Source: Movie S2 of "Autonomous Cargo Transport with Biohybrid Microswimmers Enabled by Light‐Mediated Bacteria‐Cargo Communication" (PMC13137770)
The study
The authors combine motile E. coli with synthetic lipid vesicles as cargo and test whether light made by the bacteria can act as a signal to the vesicles. The E. coli MG1655 (VS202) carry a merR-lux reporter, designed to make bioluminescence when mercury ions (Hg2+) are present. The vesicles (BcSUVs) carry BcLOV4-mCherry, a blue light-responsive membrane-binding protein.

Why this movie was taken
It belongs to a set of three comparing bacteria never given Hg2+, kept in Hg2+, or moved to Hg2+-free buffer after 3 h in 1 µM Hg2+. The file has no condition label; from the order in the text it is probably the constant 1 µM Hg2+ sample, but this is not certain. Green: mCherry expressed by the bacteria. Red: DiD dye in the vesicle membranes. Vesicles were added just before imaging. Confocal microscopy, 63x water objective, single panel, one image every 5 min; printed clock 00h00m to 08h00m. Scale bar 10 µm.

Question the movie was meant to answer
Where is the vesicle signal relative to the bacteria, and does this change over 8 h?

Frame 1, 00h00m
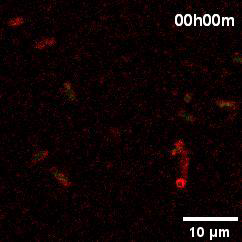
The system pairs *E. coli*, acting as both swimmer and light source, with lipid vesicles as cargo. In the bacteria, Hg2+ binding to MerR should switch on the lux genes, and luciferase then uses oxygen, reduced flavin and a fatty aldehyde to emit blue-green light. On the vesicles, BcLOV4 senses blue light through its flavin-bound LOV domain; in other work, illumination exposes a region that binds anionic phospholipids. The experiment asks whether bacterial light alone can drive this response and bring vesicles onto the cells. Neither luminescence nor BcLOV4 state is imaged directly, so vesicle position is the readout.

At the start, the bacteria are sparse, mostly single rods 3–4 µm long, with weak, uneven mCherry. Vesicle membrane is already associated with many of them: DiD outlines or overlaps several rods, and two rods show almost only DiD. This could reflect rapid adhesion, early light-driven binding in already induced cells, or dye transfer into bacterial membranes; one frame cannot separate these. A DiD ring about 2 µm wide touches the end of a labelled rod. It is too large for a single small vesicle, so it is probably a larger vesicle or a fused product. The faint speckle between cells probably includes free, unresolved vesicles, alongside detector noise.

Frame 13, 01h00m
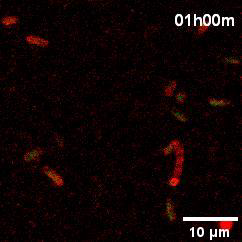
The vesicle membrane stays on the bacteria and, on several settled cells, becomes brighter and more continuous over the hour, though focus flicker makes the increase approximate. DiD now covers the two rods that showed little mCherry more evenly, and follows most of the long, curved rod. This fits small vesicles gradually covering the cell surface, but DiD transfer into the outer membrane would look similar. Coating varies: some mCherry-positive rods stay weakly labelled.

Most early cells remain in place, without clear growth or division, so they are probably stuck to the glass. One coated rod switches its tilt repeatedly, suggesting a loose tether moved by flagella or Brownian motion. Another rod arrives below the long cell by 30 min and stays, while bright DiD clumps appear only briefly, probably drifting vesicle aggregates or coated cells.

The ring persists without merging. My large-vesicle reading is less secure: a nearby round mCherry core with a DiD rim suggests a coated bacterium seen end-on.

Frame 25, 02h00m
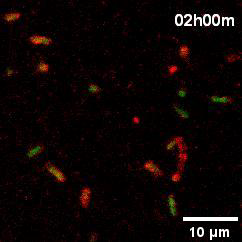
The population now separates into two kinds of bacteria. Several settled rods gain mCherry through the hour while their DiD stays weak or fades: the round core has almost lost its DiD rim, and the rods above and below the long curved body now show mainly mCherry. Because mCherry fills their interiors, continued expression and maturation is the likely cause, although a focus shift could contribute. Many arriving cells, by contrast, carry heavy DiD, probably because they collected vesicles while suspended. Most stay only briefly, as does a large mixed mass at 01h30, probably a bacteria–vesicle aggregate.

Vesicle association is therefore still cell-to-cell variable, with no uniform increase that would indicate a light-driven response.

The curved body's DiD turns beaded from about 01h40, suggesting clustering or breakup of its membrane coat. Since mCherry remains confined to its hooked end, my calling it one long rod is insecure; it may be an mCherry-positive rod attached to a dead cell or lipid tube.

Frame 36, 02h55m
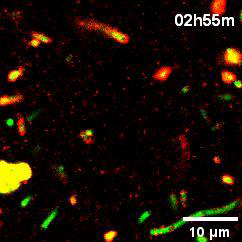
Many more bacteria now reach the glass, and vesicles and bacteria build shared aggregates: in-focus mCherry-positive cells roughly double, from about 10 to about 20 per frame. A faint DiD-rich spot near the upper right edge stays in place, brightens and gains mCherry, becoming a mixed body about 3 µm wide. It has probably captured cells and vesicles. Large DiD-dominated clumps pass repeatedly from 02h15, and larger masses saturated in both signals appear from 02h45. These probably contain packed bacteria and vesicles, but saturation hides their arrangement and autofluorescent debris is possible. BcLOV4-driven adhesion could contribute, as could passive stickiness.

Many single rods carry little DiD. Long mCherry-positive bodies, one over 15 µm, arrive already formed. They may be filaments whose division failed, perhaps from Hg2+ stress, or end-to-end chains.

The mCherry rod at the curved body's hook vanishes while the DiD strand persists, supporting two joined objects. Several settled rods dim in both signals, probably through focus drift, but the coated upper-left rod continues to gain mCherry, so accumulation inside attached cells still holds for that one.

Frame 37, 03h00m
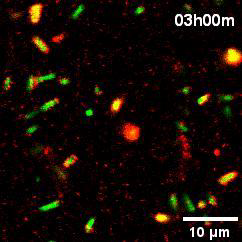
The system is exchanging suspended cells and aggregates while a small attached set stays put. Within five minutes the saturated mass and the long mCherry body have both left, so neither was anchored; swimming, drift or settling out of focus could each explain it. The mixed body at the upper right remains, which supports a lasting bacteria–vesicle cluster. A DiD-rich round body about 3.5 µm wide is new, probably a vesicle clump.

More single rods are now in focus, and they still differ widely in vesicle load. One rod has DiD wrapped around an mCherry core, as expected for membrane on the cell surface. Others carry DiD mainly at one end, suggesting patchy attachment, although movement between channel scans could mimic this. Several have almost none, so light-driven recruitment is still not evident.

An mCherry signal is back at the end of the beaded DiD strand. The earlier disappearance may have been tilt or defocus, or this may be a new cell, so it is weaker evidence for two joined objects.

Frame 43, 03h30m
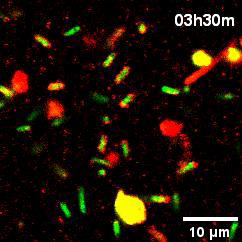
Large DiD-rich bodies are now settling as well as passing through. One, about 3.5 µm across, appears on the left side of the field at 03h05 and holds position to 03h30. It may be the round body seen near the centre at 03h00. It carries faint mCherry throughout, about a quarter of its DiD level, whereas other large DiD bodies carry almost none, so it probably combines clumped vesicles with some bacterial material or with the vesicles' own BcLOV4-mCherry. By 03h30 several similar bodies, a DiD-rich arm reaching the lasting mixed cluster and a saturated mass over 5 µm wide are present, but they have only just arrived, so they may be visitors rather than growth in place.

Single cells show no matching trend. The attached rod at upper left keeps its DiD coat while the faint rod near the scale bar stays weakly coated, so loading differs between cells sharing one bath. Vesicle–vesicle clumping therefore seems at least as important as bacterial recruitment. It need not be passive: BcLOV4 also binds itself under blue light (PMC10793642).

The strand's end mCherry is gone again by 03h05 while the strand persists, which favours passing cells over one long bacterium.

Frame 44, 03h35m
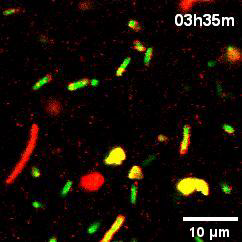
The system has swapped most of its visible members in five minutes, so turnover between suspension and the glass still outweighs local assembly. The saturated mass over 5 µm wide has gone and smaller mixed masses are present; it could have broken up, but separate arrivals are equally likely. The mixed cluster at the upper right loses its DiD-rich arm and bright neighbour, so those were visitors rather than growth.

The lasting bodies all dim together: the cluster, the left-hand DiD body, the round mCherry cell right of centre and the coated upper-left rod, which is only just visible at its site. A shared focus shift explains this better than lipid loss or detachment, so the upper-left rod can still be attached.

A smooth, curved DiD body about 12 µm long and 1–2 µm wide has arrived without visible mCherry. It could be a lipid tube or a coated filament that lacks mCherry. A second long body has an mCherry core with DiD edges, as expected for a coated bacterium.

The single rods in focus carry DiD mostly in patches or at one end, with no general rise in loading.

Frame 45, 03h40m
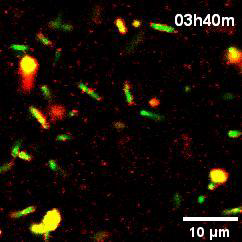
The suspended cells and aggregates have turned over again within five minutes, while the long-lasting bodies stay put. The smooth 12 µm DiD body and the large DiD-only oval have both gone, so neither was firmly anchored. The upper-right cluster, the left-hand DiD body and the upper-left coated rod all brighten together, as expected when focus returns, so none of them had lost lipid or come loose. The upper-left rod reappears at its old site with its DiD still on it, which shows that a coat can last on an attached cell.

New saturated masses combine both signals. One trails a DiD-rich lobe, suggesting vesicle clumps joined to packed bacteria; the two-lobed mass at lower left may be the earlier two-lobed mass after drifting, or a separate arrival.

Many single rods remain outside these masses. One coated rod now lies beside the left-hand DiD body, but others carry only DiD spots along the side or at the ends, and some almost none. Adhesion is patchy and there is no shared rise in coating. That alone does not exclude light, because each cell may emit a different amount and vesicles bind where they touch.

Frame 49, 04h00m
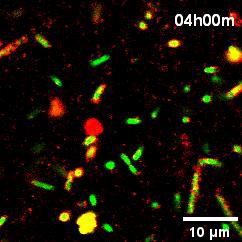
The bacteria near the glass are again as numerous as at 03h30, with more in-focus, mCherry-bright rods from 03h45 onward. The round and upper-left resident cells sharpen over the same minutes, so much of the increase is focus recovering from 03h35 rather than new cells, although settling or swimming toward the surface may add some. One newly arrived pair is joined end to end at a narrow waist, as in late division, but its division was not followed here.

Vesicle membrane stays unevenly shared. Some rods have a DiD rim around an mCherry core, and a round core with a rim is probably a coated cell seen end-on. Neighbours remain nearly bare, including the lasting faint rod by the scale bar, so no population-wide recruitment is seen.

The left-hand DiD clump persists and becomes brighter and more compact, which suggests better focus or added vesicles and supports attachment to the glass. The upper-right cluster also remains. The saturated mixed masses of 03h40 left within five minutes. By 04h00 a DiD-only body about 3.5 µm wide touches a line of two coated rods, possibly a vesicle clump bridging to cells, though whether this contact lasts is unknown.

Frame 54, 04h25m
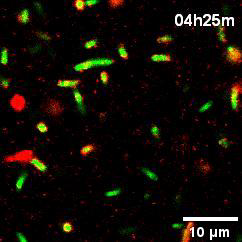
Bacteria and vesicles keep making contacts that do not last. The DiD-only body touching two coated rods at 04h00 has left them within five minutes, so that possible bridge was brief or simply chance proximity. A DiD-rich tube or filament lies against the left-hand clump at 04h20 and is gone by 04h25, when a tapered DiD body touches a different coated rod. The saturated mass also leaves by 04h05, and a ring-shaped mixed aggregate appears only at 04h15.

The settled bodies remain, but by 04h25 the left-hand clump, the upper-right cluster and the faint rod by the scale bar have all dimmed together. A focus shift is the simplest explanation, so the clump's earlier brightening is weak evidence for added vesicles.

Long mCherry bodies of about 7–9 µm with little DiD appear at 04h20 and 04h25, probably filaments or chains. Single rods still range from rimmed or end-labelled to nearly bare, so no shared, light-driven rise in coating is evident.

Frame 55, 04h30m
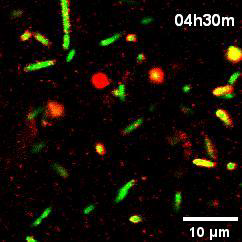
The lasting bodies brighten together: the left-hand clump, the upper-right cluster and the weakly coated rod by the scale bar all recover within five minutes. This supports the focus shift inferred at 04h25 and argues against lipid loss and regain. The mCherry in the left-hand clump returns with its DiD, at about 40% of the DiD level, at the upper end of its earlier range, so it is a lasting part of the clump rather than a new capture. Simple DiD bleed-through is unlikely, because a bright round DiD body nearby shows almost none. Trapped bacteria or the vesicles' own BcLOV4-mCherry could supply it.

Contacts remain brief: the tapered DiD body and the coated rod it touched have both gone. A new round body about 3 µm wide has an mCherry-rich centre and DiD periphery, probably bacteria in vesicle membrane or a coated cell end-on.

An mCherry body over 9 µm long has arrived with a narrow point along it, favouring a chain of undivided or attached cells. Rods still range from heavily rimmed to nearly bare, sometimes side by side, with no shared rise in coating.

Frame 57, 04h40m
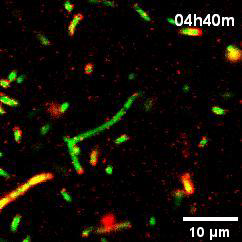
The bacteria include very long cells or chains that load with vesicles as unevenly as the short rods do. An mCherry body with a bent end and a faint DiD-tipped side arm touches the upper-right cluster at 04h35. By 04h40 a similar shape, now fully in focus, lies more than 20 µm away, with a long arm of about 15 µm and a short arm of about 5–6 µm. It is probably the same object, drifting as a joined unit: attached filaments or a cell chain, rather than *E. coli* branching by growth. It carries only DiD spots and a DiD tip, whereas another long body, over 11 µm in view, has DiD along both sides of its mCherry core. Contact history, surface properties or light output could each differ between these cells; the frames do not say which.

The upper-right cluster persists. The left-hand clump dims in DiD and mCherry alike as a rod comes to touch it, with their ratio little changed. It has probably tilted or shifted in depth rather than lost bacteria. Single rods still range from rimmed to nearly bare.

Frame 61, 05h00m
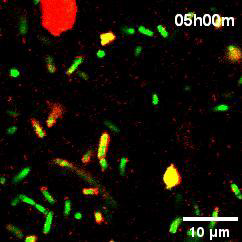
Large lipid bodies without visible bacteria keep reaching the glass, while loading of single cells stays uneven. By 05h00 a DiD-only body over 6 µm wide has arrived at the upper edge. DiD labels membrane, so its filled interior suggests packed or multilamellar lipid rather than one hollow vesicle, although saturation could hide a lumen. It was absent at 04h55, so it drifted or settled in already formed.

The branched body and the long coated body both left by 04h45. At 04h55 a curved body about 11 µm long shows DiD around an mCherry core and beyond its ends, probably a coated filament or chain; it has moved on or out of focus by 05h00. A line of nearly bare rods then lies near DiD-rimmed cells, and one joined pair carries more DiD on its longer member. Loading therefore differs even between touching cells, so the bath they share does not set it.

The left-hand clump lost its 04h40 rod by 04h45, and a coated rod touches it at 05h00. Its own faint mCherry is present with and without these visitors, so they are not its only source.

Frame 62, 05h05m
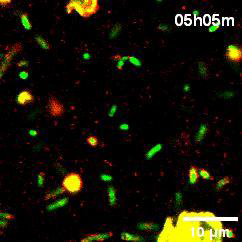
Bacteria and vesicles are still being exchanged mainly as ready-made aggregates. A saturated mixed mass at least 12 µm wide, the largest so far, has come in at the lower edge where only scattered cells lay five minutes earlier. It must have drifted or settled in rather than grown there, and it could be packed bacteria and lipid or autofluorescent debris. The DiD-only body at the upper edge has gone; the irregular mass now nearby carries both signals, so it is probably a different aggregate. A new round mixed body about 3.5 µm wide has a DiD rim, suggesting bacteria enclosed in or coated by vesicle membrane, though saturation hides its interior.

The left-hand clump has lost its coated rod but keeps its faint mCherry at much the same ratio to DiD, so the rod was a visitor and the mCherry belongs to the clump. The upper-right cluster and weakly coated rod by the scale bar persist. Other single cells still range from rimmed to nearly bare, with no shared rise in loading.

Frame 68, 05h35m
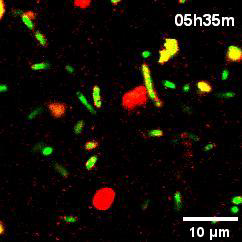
Elongated bacteria now pass near the glass in a burst, while fewer of the short rods carry a full vesicle coat. About a quarter of single cells now have DiD over most of their body, against about two fifths in the half hour before 05h00, without more cells in view. Detachment, exchange for bare cells or bleaching could each thin the coat.

Smooth, curved mCherry bodies about 13 µm long are present by 05h15, and others follow until 05h30. They lack clear constrictions, so filaments whose division failed fit these better than chains, probably from Hg2+ or other stress, though none was seen growing. Their DiD ranges from scattered edge spots to a coat along most of a body over 15 µm long at 05h30.

One small coated cell left of centre stays for the whole interval, turning between round and rod-shaped while keeping its DiD rim. This supports reading small rimmed rounds as tethered bacteria seen end-on, and shows that a coat can last 30 minutes.

The huge mixed mass left by 05h10. By 05h35 three large DiD-only bodies have arrived, one against a coated filament; contact may be chance. The left-hand clump keeps its own faint mCherry, and rods touching it add brighter spots.

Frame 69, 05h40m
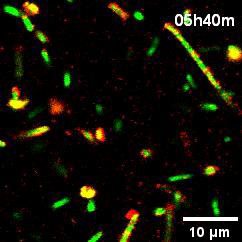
Bacterium–vesicle contacts are again short-lived for drifting objects. All three large DiD-only bodies have left within five minutes, and so has the coated filament that one of them touched, so that contact was brief or chance. The small coated cell left of centre is not exactly at its earlier site, but a DiD-rimmed rod lies within about 2 µm of it. That is within the range over which the cell has been pivoting, so it has probably swung on its tether with its coat intact rather than come loose.

The longest coated body so far, about 18–20 µm, has arrived already formed. DiD lies in patches along its mCherry core, with gaps between them, as expected for vesicles sticking at separate sites. No clear constrictions show, which favours a filament, but patches at hidden junctions in a chain remain possible. At upper left, two rods hold position while two more now extend their line, suggesting loose end-to-end adhesion rather than division.

The left-hand clump, upper-right cluster and rod by the scale bar persist. Near-bare rods remain beside coated ones, so a shared rise in coating is still not evident.

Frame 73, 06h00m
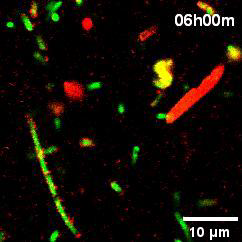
The long coated bacterium keeps its vesicle patches while it pivots and tilts near the upper-right cluster from 05h40 to 05h55. At 06h00 a body with the same patchy coat lies across the field, 22–24 µm long. A rod touches it about a third of the way along, as one did at 05h55, so it may be the same filament carrying an attached cell, although a separate arrival remains possible. If so, my 18–20 µm estimate missed an out-of-focus end. A narrow mCherry gap along it keeps a chain plausible.

A DiD-only body about 14 µm long and 2–3 µm wide arrives within the last five minutes, already formed and probably packed lipid. The rod at its tip could be adhering or touching by chance. Mixed masses remain transient.

At upper left, two rods hold position while others join and leave, which supports loose contact. The left-hand clump and upper-right cluster persist. Short rods remain patchy or nearly bare, so loading still shows no shared rise.

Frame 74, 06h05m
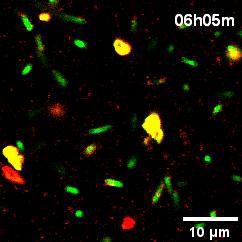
The suspended bacteria and lipid bodies have again turned over within five minutes, and the field now holds mostly short, separate cells. The 14 µm DiD-only body and the 22–24 µm patchy filament have both left, so neither was firmly anchored. The rods touching them went too, which leaves open whether those contacts were true adhesion.

More than a dozen short mCherry rods are now in focus, many with little DiD. One carries DiD over one half, and of two rods meeting in a V, one has DiD along its length while the other is nearly bare. After six hours in a shared bath coating is patchy and sparse rather than rising. This does not decide between passive and light-driven binding, since cells may differ in light output as well as in contacts.

Three saturated mixed masses are present. One abuts a DiD-rich body with a distinct boundary, so they may adhere without having fused. The S-shaped mass of 06h00 could have drifted and changed shape or been replaced. The left-hand clump, upper-right cluster and two upper-left rods persist.

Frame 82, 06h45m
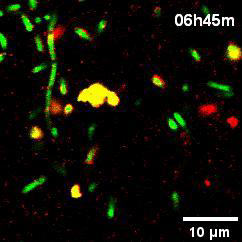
The bacteria now include a clear chain. A body about 20 µm long has arrived already formed at 06h45, with a gap between its rod-length segments, so at least some of the long bodies I favoured as filaments are probably cells still joined after division or stuck end to end. It may be the long body entering at 06h40. It passes one DiD-rich body and lies against the left-hand clump, but most of it carries little DiD, so contact with lipid does not guarantee coating.

One short coated rod left of centre appears to stay within about 2 µm of one site, pivoting and probably standing end-on at 06h30 with its DiD rim intact. This supports durable coats on loosely tethered cells.

The three 06h05 masses left within five minutes; a lobed mixed mass about 7.5 µm wide and two DiD-only bodies have newly arrived. The left-hand clump, upper-right cluster and scale-bar rod persist. Near-bare rods remain common, so loading shows no shared, light-driven rise.

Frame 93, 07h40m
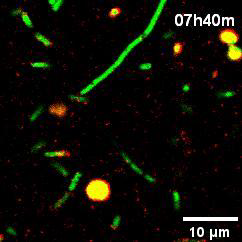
The bacteria near the glass remain unevenly coated late in the run. A round mCherry cell right of centre, probably standing end-on, stays essentially DiD-free throughout, and the rod by the scale bar remains weakly coated. A rod with DiD over one half shows that coating is still patchy, with no sign of a shared rise.

Very long bacteria pass again. One with at least 24 µm in view is present at 07h20, gone by 07h25, and a similar one, at least 23 µm long, enters by 07h40. Each has a narrow gap, suggesting chains of filamentous cells, yet carries almost no DiD.

The left-hand clump keeps its mCherry without a resident rod, and mCherry now stands higher relative to DiD than in earlier hours. Its DiD has weakened while its mCherry has not, so it is losing or bleaching dye rather than simply leaving focus. Trapped bacteria or the vesicles' own BcLOV4-mCherry could supply the mCherry; the latter makes my bacterial reading of mixed masses insecure. The smooth new 4.4 µm DiD-rimmed sphere could likewise be a protein-loaded lipid body. A similar body touches the persistent upper-right cluster, but has only just arrived.

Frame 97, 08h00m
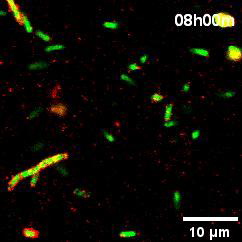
The run ends with a few bacteria heavily coated in vesicle membrane and most almost bare. A body about 12 µm long at lower left has DiD along both edges and around its ends, with a short side arm that is probably an attached rod. It may be the coated body at the right edge at 07h55. Another coated long body touches the resident upper-left rods, yet most short rods carry only spots.

The mixed sphere and the body touching the upper-right cluster left by 07h45, so that contact was brief. The cluster, left-hand clump and scale-bar rod persist; their dimming at 07h50 fits a focus shift. DiD-only spheres about 2–3 µm wide show no mCherry, so bleed-through is unlikely to explain mixed bodies, and BcLOV4-mCherry is not detectable on every lipid body.

Over 8 h, association began immediately, stayed uneven and then declined: about two thirds of mCherry-visible cells were coated over most of their body soon after 01h00, and under a fifth at the end. Attached cells lost DiD while keeping mCherry, so focus alone does not explain it. Detachment, turnover, fewer free vesicles and bleaching remain possible, and without light measurements this movie cannot say whether light drove the binding.

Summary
In this system, Hg2+ should induce lux in *E. coli*, and the emitted blue light should drive BcLOV4 on the vesicles onto anionic lipids. BcLOV4 also binds itself under blue light and reverts in the dark within about half a minute (PMC10793642), so light could clump vesicles too. The movie shows neither light nor BcLOV4 state, only mCherry and vesicle DiD.

At 00h00 the bacteria are sparse and dim, and DiD already overlaps most of them. Attached cells brighten in DiD over the first hour and in mCherry for about three hours, while in-focus mCherry-positive cells rise from about 10 per frame at 02h00 to 25–35 by 03h30–04h00. From 02h15 DiD-rich clumps and then saturated mixed masses pass through. Most leave within 5–10 minutes, while a mixed cluster at the upper right and a DiD-rich clump on the left (from 03h05), which carries faint mCherry throughout, persist. Shared dimming at 03h35, 04h25 and 07h50 is loss of focus.

Single rods range from rimmed to bare throughout, and long coated filaments or chains pass, as at 05h40. The coated share of cells falls from about 05h00, and by 08h00 most short rods carry little DiD. Individual coats can last: one tethered cell left of centre keeps its rim from about 04h20 to 06h45.

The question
Vesicle signal lies mainly at bacterial surfaces, as rims, end caps or patches, and also in bacteria–vesicle aggregates and DiD-only bodies. It does change. Cells with DiD over most of their body are about 70% of the few mCherry-visible cells at 01h00–01h25, about 45% at 03h00–04h00, 27% at 05h00–05h25 and 17% at the end. The diffuse DiD background also falls several-fold, as expected if free vesicles are used up, though bleaching is possible.

The companion movies make the association look condition-dependent. In Movie S1, probably bacteria never given Hg2+, almost no cell is coated at any time, although occasional bright DiD bodies show that the dye is detected. In Movie S3, probably cells moved to Hg2+-free buffer, about 70% are coated in the first hour but only about 6% after 3–4 h. In this movie coating lasts longest, which fits a Hg2+-dependent signal and argues against simple passive stickiness to any *E. coli*. It does not prove that light is the cause: Hg2+ may alter the cell surface, display settings may differ, each condition is one field, and the condition labels are inferred from order. Unevenness between cells is no evidence against light. Luminescence measurements, and vesicles lacking functional BcLOV4, are needed.

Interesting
1. Attached bacteria lose vesicle membrane. The upper-left rod can be followed at its site: DiD-dominated at 00h00, a coated mCherry cell at 02h00–03h30, nearly bare at 08h00, its DiD down to about a third of its peak while mCherry stays high. A lower-left rod also loses its coat but drifts out of focus. Detachment as light output wanes, or bleaching, could explain this. Confident of the loss, unsure of cause. Test: track immobilised cells with luminescence measured, at several laser doses.

2. Long bodies of about 10–24 µm carry DiD in patches or almost none (05h40, 07h20, 08h00). Some are probably filaments under Hg2+ or other stress, others chains. Confident of their length, unsure of cause. Test: measure lengths across Hg2+ doses with membrane and DNA stains, and map patches against septa and poles.

3. Filled DiD bodies without visible bacteria arrive ready-made (02h15, 03h30, 05h00), and are scarcer in the companion movies. BcLOV4 self-binding could clump vesicles and compete with cell coating. Moderately sure of clumping, unsure of fusion or of a role for light. Test: image vesicles alone, dark or lit, with lipid- and content-mixing assays.

